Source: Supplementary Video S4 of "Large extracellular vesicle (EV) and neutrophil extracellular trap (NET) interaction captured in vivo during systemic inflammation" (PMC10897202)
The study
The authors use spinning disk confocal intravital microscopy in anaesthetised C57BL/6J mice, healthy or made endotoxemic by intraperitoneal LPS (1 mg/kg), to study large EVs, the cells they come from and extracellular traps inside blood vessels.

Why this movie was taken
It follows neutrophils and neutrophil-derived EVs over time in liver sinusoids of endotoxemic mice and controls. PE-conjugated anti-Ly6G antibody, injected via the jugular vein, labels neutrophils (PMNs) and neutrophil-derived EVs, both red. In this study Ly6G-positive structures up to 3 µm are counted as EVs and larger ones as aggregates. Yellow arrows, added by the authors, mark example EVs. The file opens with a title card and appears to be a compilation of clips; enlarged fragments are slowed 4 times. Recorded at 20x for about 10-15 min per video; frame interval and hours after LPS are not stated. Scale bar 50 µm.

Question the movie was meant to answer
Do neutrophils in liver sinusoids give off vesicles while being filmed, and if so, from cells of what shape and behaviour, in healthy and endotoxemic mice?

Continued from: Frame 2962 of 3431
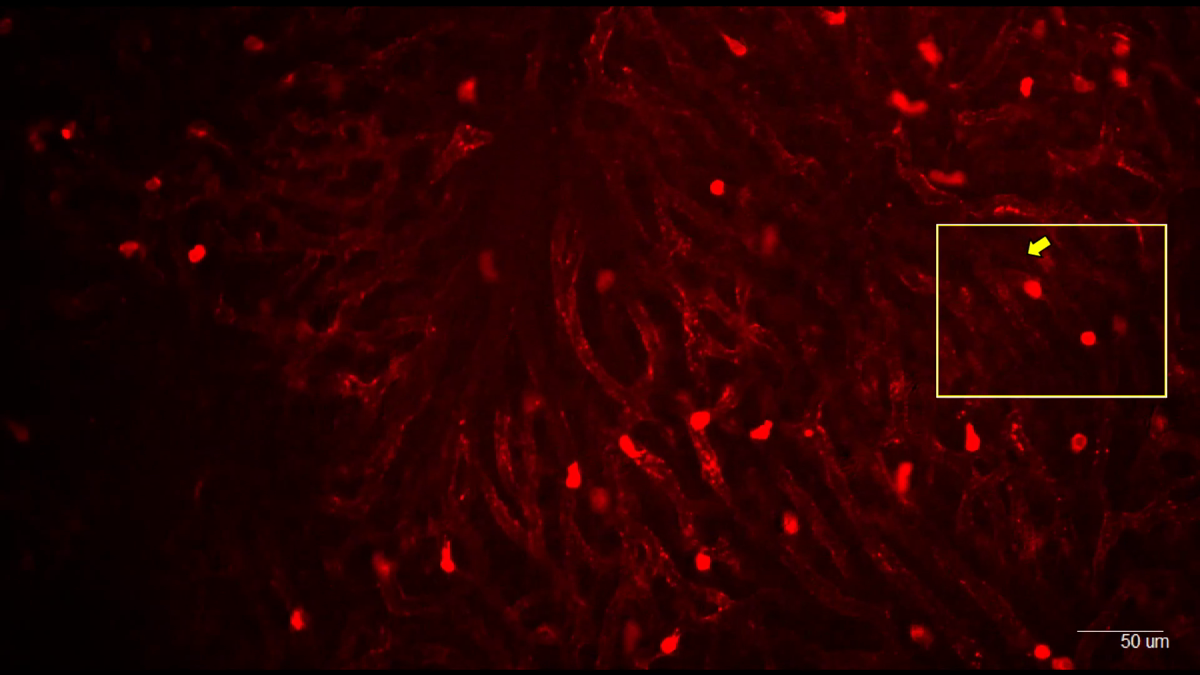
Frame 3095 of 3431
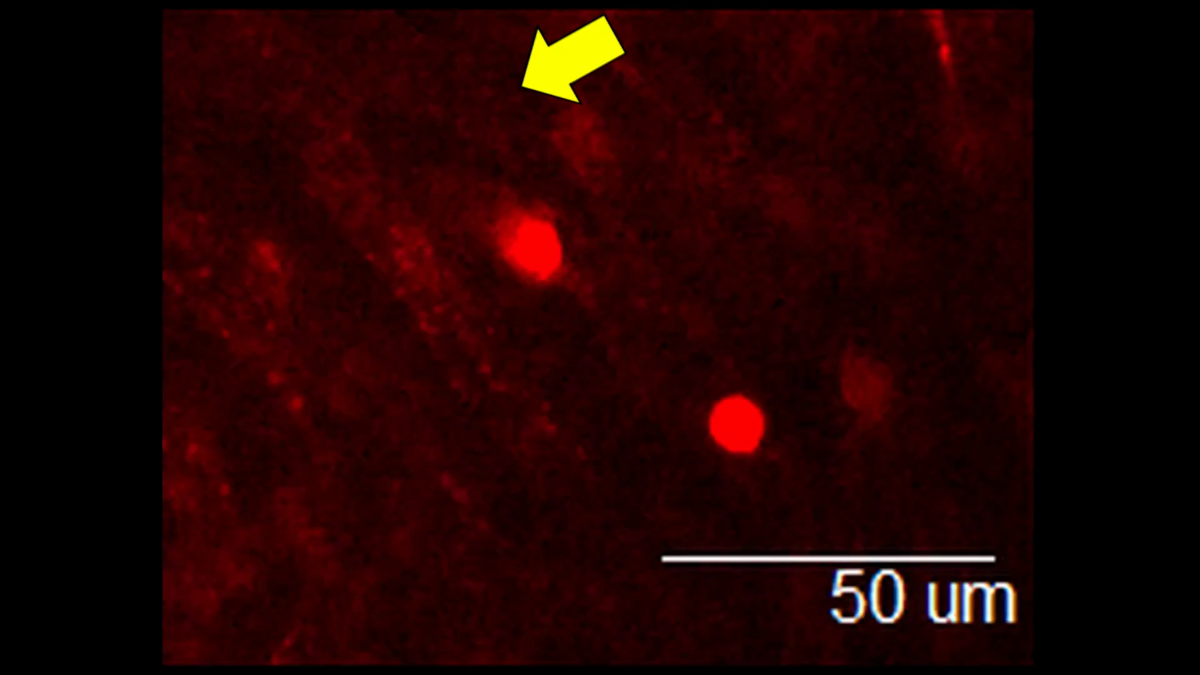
In the 24 h endotoxemic liver, a compact neutrophil that had been parked in the sinusoid sets off, while most of its neighbours stay put. The lower of the two cells near the arrow first holds, then moves about 12 µm toward the upper one, touches it, and next appears beyond it, near the arrow's original target. The upper cell keeps its place throughout, so the lower cell has squeezed past it and covered almost 70 µm in all. It then stops, its rear drawn into a short process, suggesting release followed by re-adhesion. Its short advances and contact with the neighbour fit crawling, but carriage by flow is not excluded.

The authors' arrow then moves to the track behind the stationary neighbour. A small EV-sized dot can now be seen there, on the path the traveller took, though its origin is not resolved at this scale. Another neutrophil appears abruptly beside an arrested one elsewhere, probably delivered by flow.

The enlargement returns to the start: both cells are 8-9 µm, tailless and about 40 µm apart, the upper with a blurred fringe.

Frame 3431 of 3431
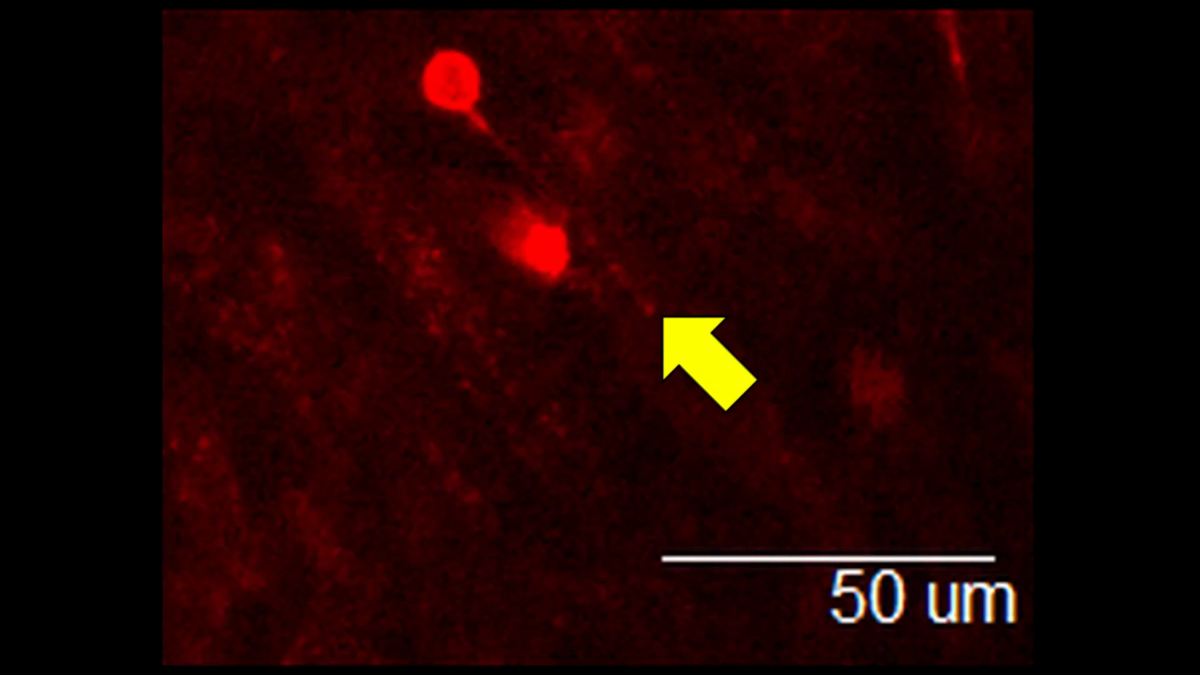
The parked neutrophil becomes a traveller and sheds a bead that can be followed from tail to wall. It creeps at first, then its rear draws to a point and it advances about 30 µm in short steps to touch its stationary neighbour, passes it and stops almost 70 µm from its start, trailing a thin process with a bead of about 1-1.5 µm on it. The repeated steps and pointed rear favour crawling.

Once the cell has stopped, the bead leaves the tail and moves backward along the path just travelled. It covers about 6 µm in each of the first two sampled steps, skirts the neighbour on the side the cell had used, slows and settles on the far side, some 30 µm from where it came off, while the cell shifts by only 1-2 µm. Faint linear signal follows part of this path. A stretched tether, freed at the cell and still anchored behind, would recoil in this way; blood flow dragging a detached vesicle along the wall is the main alternative. The cell's tail shrinks to a stub at once, so the traveller, not the neighbour, is the source.

The bead finally fades. The stopped cell shows a new 10-12 µm tail pointing back along its path, probably an anchored thread returning to focus or a tail re-extending, so some membrane may remain tethered.

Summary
Neutrophils in liver sinusoids alternate between arrest and movement, and membrane stuck to the vessel wall can be left behind when they leave. Titles divide the film into 0, 2, 6 and 24 h sections, two healthy fields and then endotoxemic ones. At 0 h, about 10-20 mostly round cells occupied each field. One drew EV-sized beads out of its rear on thin threads and slid partly back (267-750). Another travelled in bursts, leaving an anchored bead (890-1380).

After LPS, neutrophils were denser and more often elongated: roughly 50-70 at 2 h (1485-1709) and 60-100 in three 6 h fields (1863-2857). At 2 h a crawler apparently lost the knob at its tail end. At 6 h rear processes stretched, beaded and broke, and tail tips held on the wall while bodies advanced. At 24 h (2962-3431) 30-50 cells remained, many still elongated; a compact one squeezed past a neighbour and shed a bead that ran back along its track.

Traction against rear adhesion, followed by tether rupture and recoil, is the probable mechanism. It resembles the retraction-fibre vesicles (migrasomes) reported for neutrophils in mouse liver vessels (PMC11473597) and trails from elongated uropods (PMC7806483). Intervals between images are unknown.

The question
Largely answered for the examples shown. Neutrophils give off EV-sized Ly6G-positive membrane while filmed, mostly when moving away from an anchored rear, in both healthy and endotoxemic livers. The best cases are frames 3095-3431 (24 h, bead followed off the tail), 1863-2031, 2108-2255 and 2381-2857 (6 h), and 890-1142 (0 h). The 2 h dot (1590-1709) probably came from the crawling cell's tail, though its jump was not resolved. The beads at 400-750 (0 h) may have stayed tethered. Parents at 2 and 6 h were elongated, tailed crawlers; at 0 and 24 h they were compact cells that grew only a short rear point. Budding from a resting, unpolarised cell was not seen. Selected examples, unseen tethers and focus drift prevent comparing release rates.

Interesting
1. Shed beads jumped backward along the parent's track: about 8 µm at 0 h (1212-1380), 10 µm at 2 h (1590-1709) and 30 µm, slowing as it went, at 24 h (3095-3431). Snapped tethers may recoil and carry vesicles to the parent's old anchor, so EVs could gather where a cell paused. Confidence is moderate at 24 h, lower elsewhere; flow could also drag beads. Fast imaging with a second membrane dye and labelled plasma would separate these.

2. Cells left membrane with and without LPS, but the 2 and 6 h parents crawled with long tails while a round 0 h cell moved in bursts. LPS may change how membrane is shed, from sudden detachment to sustained traction. Confidence is low, given so few cells and a compact parent at 24 h. Blocking CD44 or myosin II in timed sequences would test it.

3. A following neutrophil reached a shed bead, which was then no longer seen separately (2703-2857). Neutrophils may collect or displace each other's remnants, altering local signalling. Confidence in contact is moderate, in uptake low. Mixed transfer of differently labelled neutrophils, with a pH-sensitive membrane dye, would test uptake.

